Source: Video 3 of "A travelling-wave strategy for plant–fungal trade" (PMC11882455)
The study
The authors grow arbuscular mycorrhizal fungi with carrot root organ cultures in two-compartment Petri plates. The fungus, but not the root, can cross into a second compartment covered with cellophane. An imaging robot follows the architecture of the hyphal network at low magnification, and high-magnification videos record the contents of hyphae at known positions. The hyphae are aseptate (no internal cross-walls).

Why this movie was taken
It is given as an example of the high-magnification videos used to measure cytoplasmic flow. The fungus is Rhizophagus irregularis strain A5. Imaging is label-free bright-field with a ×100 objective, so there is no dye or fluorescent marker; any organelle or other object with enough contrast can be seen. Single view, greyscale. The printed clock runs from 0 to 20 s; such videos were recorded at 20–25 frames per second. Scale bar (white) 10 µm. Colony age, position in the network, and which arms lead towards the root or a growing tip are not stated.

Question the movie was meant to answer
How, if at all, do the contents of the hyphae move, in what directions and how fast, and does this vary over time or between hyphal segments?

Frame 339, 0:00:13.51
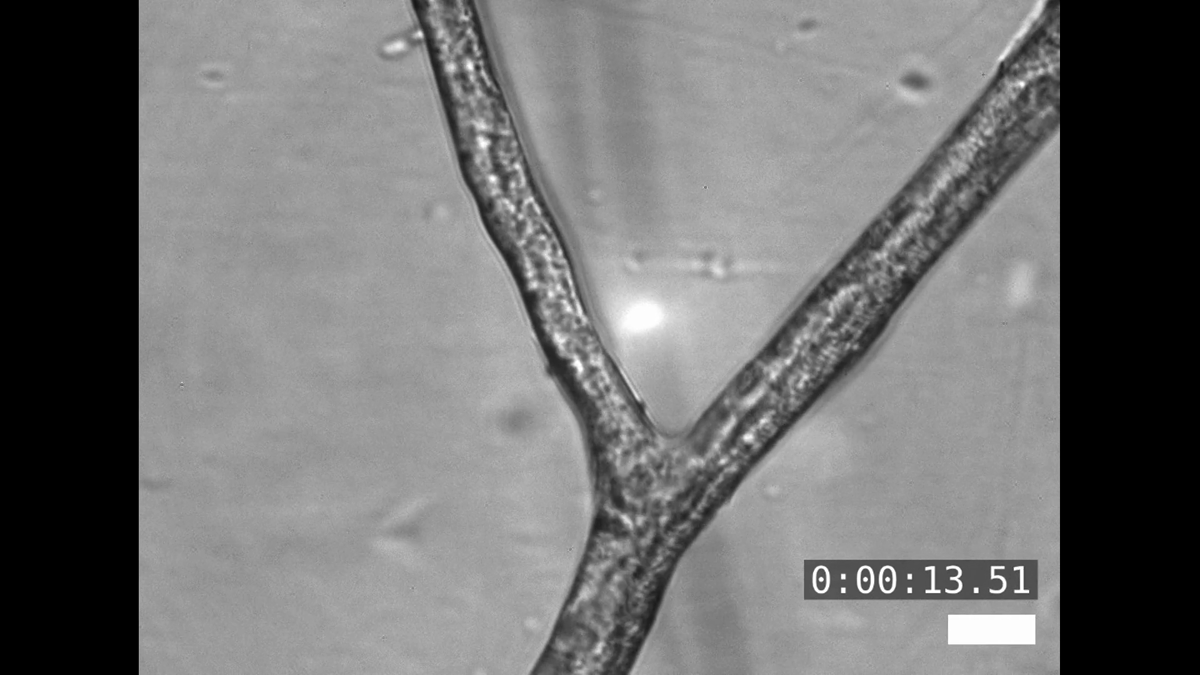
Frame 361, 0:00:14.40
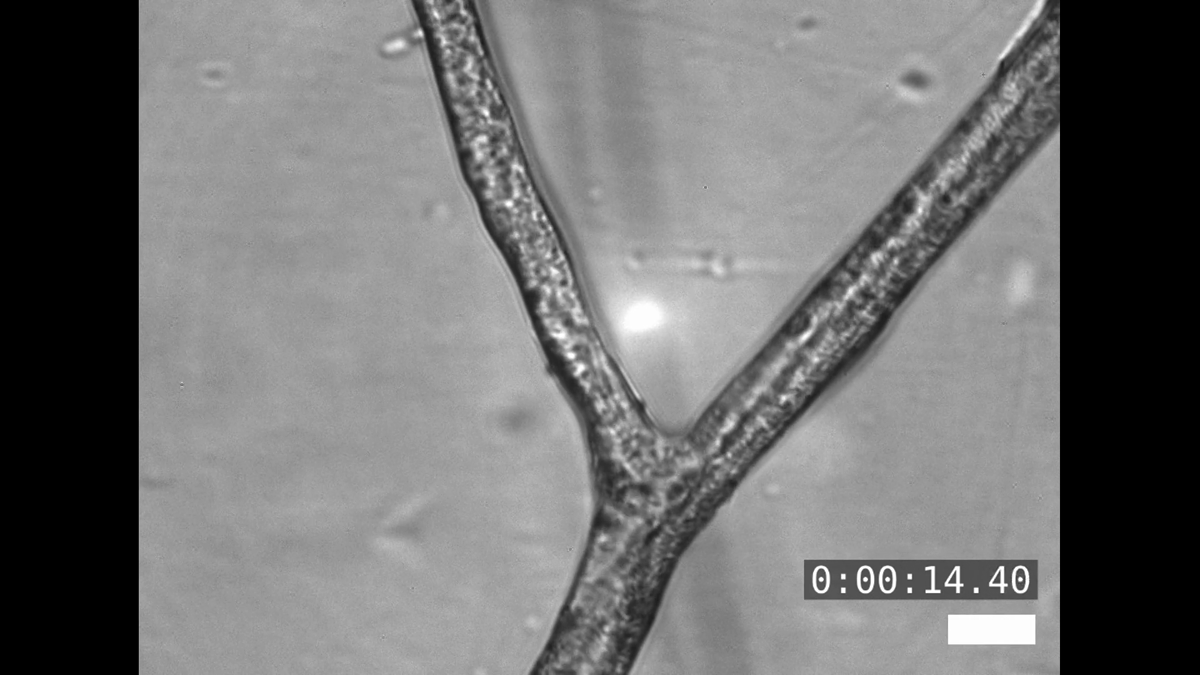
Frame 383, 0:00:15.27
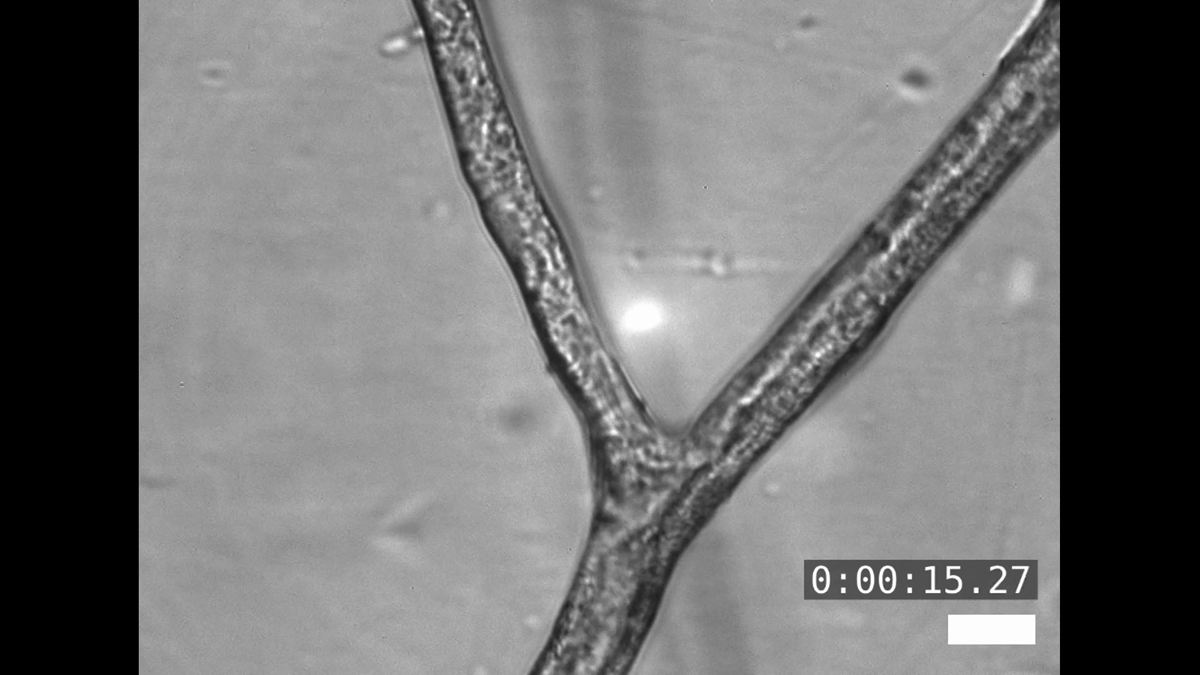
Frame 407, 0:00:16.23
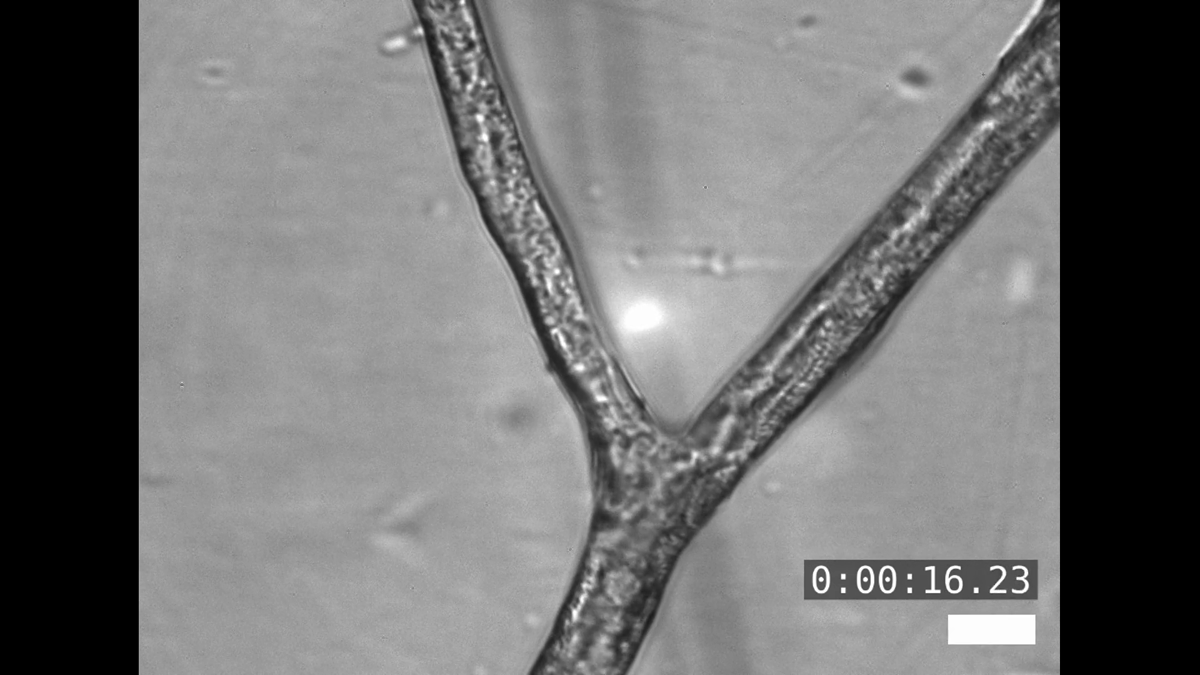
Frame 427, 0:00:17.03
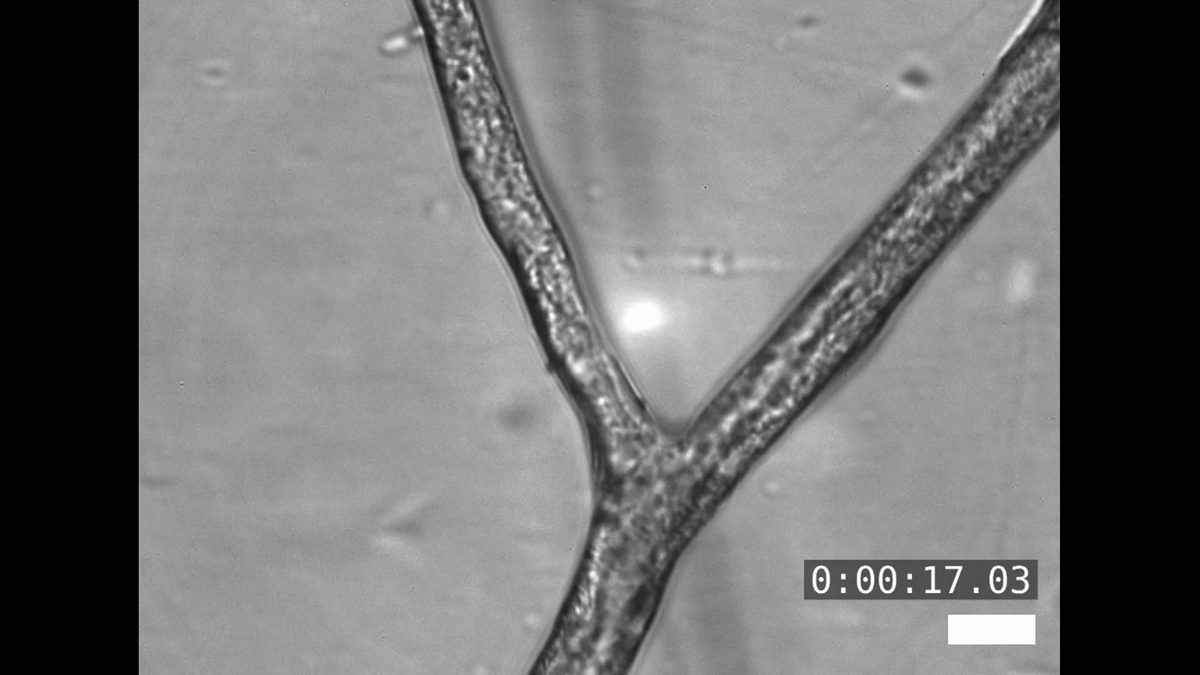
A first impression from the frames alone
Fastest flow runs in a lane beside one wall, an asymmetric profile that should not persist at low Reynolds number. The notes measure similar speeds across the right arm at about 13.5 s, then 18-20 µm/s in the inner lane against 8-9 µm/s in the outer lane at 16.2 s. By 20.0 s the order has flipped, with the inner lane at 7-8 and the main lanes at 10-12 µm/s. The border between lanes survives while granules on both sides are replaced. In a narrow tube of uniform fluid at very low Reynolds number, an entrance asymmetry should fade within about one tube width. Persistent shear farther out implies something else: lanes of different viscosity (vacuole versus dense cytoplasm), a lengthwise membrane partition, or active driving along one side. This also weakens the simple idea that lanes reflect only laminar entry from the junction.

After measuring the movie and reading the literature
One hypha briefly carries two flow speeds
In one arm of one filmed fork, for about three seconds, half of the tube's contents ran at about 20 µm/s beside contents going the same way at about 8 µm/s, and this split was weakest at the fork and strongest several tube widths downstream; its cause was not tested.

This is one event in one arm of one movie, and its cause was not tested: there is one focal plane, no label and no perturbation. With a fixed rule, an extended same-direction split appeared in 1 of 4 validly aligned arms longer than 30 µm.

Hyphae of this fungus are open tubes without cross-walls, so contents might be expected to move as one fluid, fastest in the middle. In the right arm of this fork they briefly did not. Until about 13.9 s the contents moved away from the fork at mostly 5-7 µm/s with modest differences across the tube. Then flow from the stem rose. The half of the arm on the crotch side reached 17-20 µm/s while the other half continued the same way at 7-9. The boundary was sharp and near the midline: a band straddling it held both speeds. Synthetic textures were recovered correctly and drift was removed.

Two features stand out. The inner/outer ratio was 1.0-1.3 near the mouth and 2.2-2.4 at 27-47 µm, up to six tube widths away; an entrance disturbance in a uniform fluid should fade instead. And the slow half then sped up at a position travelling at 20 µm/s (r = 0.99), close to the fast half's speed.

The first report needs correcting. The split lasted about three seconds, not to the end. The fast lane was half the tube, not a wall layer. The later reversal was local: at 19-20 s the inner lane was slower in one stretch and faster in two.

The likeliest reading (about 45%) is mechanically unlike contents side by side. Near-constant average flow along the arm at 16.0 s fits it. Against it: texture did not differ, in-plane flux did not balance at other times, and the final speed-up outran the outer material. Active driving on one side (about 35%) remains open. A fixed partition is unlikely because the border moved and the split vanished.

Video 6 shows only a small, patchy version; Video 9 none, but its flow was slow. Video 5 and two other arms were untestable.

The paper (PMC11882455) describes antiparallel streams, and Fig. 1b draws unequal opposite streams along the two walls. It samples centre lines, so gives no cross-tube profile; its no-lag result over 1 mm does not resolve lanes. What is left as new is the same-direction case, seen once. Imaging several depths with cytoskeletal and vacuole labels would test the cause.

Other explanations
Active driving along one side (motors or cytoskeleton): about 35%. For: antiparallel streams in one tube, here in the stem and across the paper, are hard to get from pressure alone. Against: near-constant mean along the arm at 16.0 s. Untested: no label or inhibitor.

A stream tilted in depth, rising into focus along the arm: about 10% as the main cause of the growth with distance; likely as a contributor, given the flux mismatches. Untested: single focal plane.

Entrance effect in one uniform Newtonian fluid: under 5%. It should decay within about one width (established low-Reynolds physics); the asymmetry grew. No Stokes simulation was run.

Two depths of one parabolic profile: under 5%. A centred parabola is left-right symmetric at every depth.

Fixed lengthwise membrane: under 5%. The border shifts and the extended split is gone by about 18 s.

Measurement artefact (aliasing, drift, stationary bright line): under 3%.

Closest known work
PMC11882455 (opened; the source): nearest. Same organism and movie; antiparallel streams, transient 20 µm/s flow, and a figure drawing unequal opposite streams along the two walls. Left as new: same-direction lanes of unequal speed with a measured cross-tube profile, growth of the asymmetry away from the fork, and a lane-specific speed-up travelling at about 20 µm/s, each seen once.

PMC2694278 (opened): perspective on Neurospora; streaming up to 60 µm/s and free flow through septa. Differs: septate fungus, no lanes.

PMC5519613, PMC12069525, PMC13680970: seen in search results only, not opened; bulk streaming in septate hyphae or organelle motion in plant cells.

Eight searches found no paper on parallel same-direction lanes in a mycorrhizal hypha. The index covers openly licensed work by title and abstract, so this is weak evidence of absence.

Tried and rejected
Aliasing: synthetic test passed. Drift: removed. Less granular fluid in the fast lane: no clear texture change, which counts against my reading. Extra fluid arriving from the left arm: rejected, it flows away from the fork at 3-5.5 µm/s. Distance-ordered onset of the fast lane: none, r = 0.08. Video 5e as a second example: strip was off the hypha. Video 6 top and Video 9 upper arms: strips misaligned, discarded. Video 3 stem (17 µm, 11 of 152 windows) and Video 6 bottom (14 µm, 4 of 76) passed the rule at times but are too short to test persistence. Whole-fork flux balance: visible stem velocities do not balance the arms before about 18 s (my estimate from checks, circular tubes assumed), so hidden out-of-plane flow is probable. Not possible here: several focal depths, labels, inhibitors. Not run: two-fluid Stokes comparison.

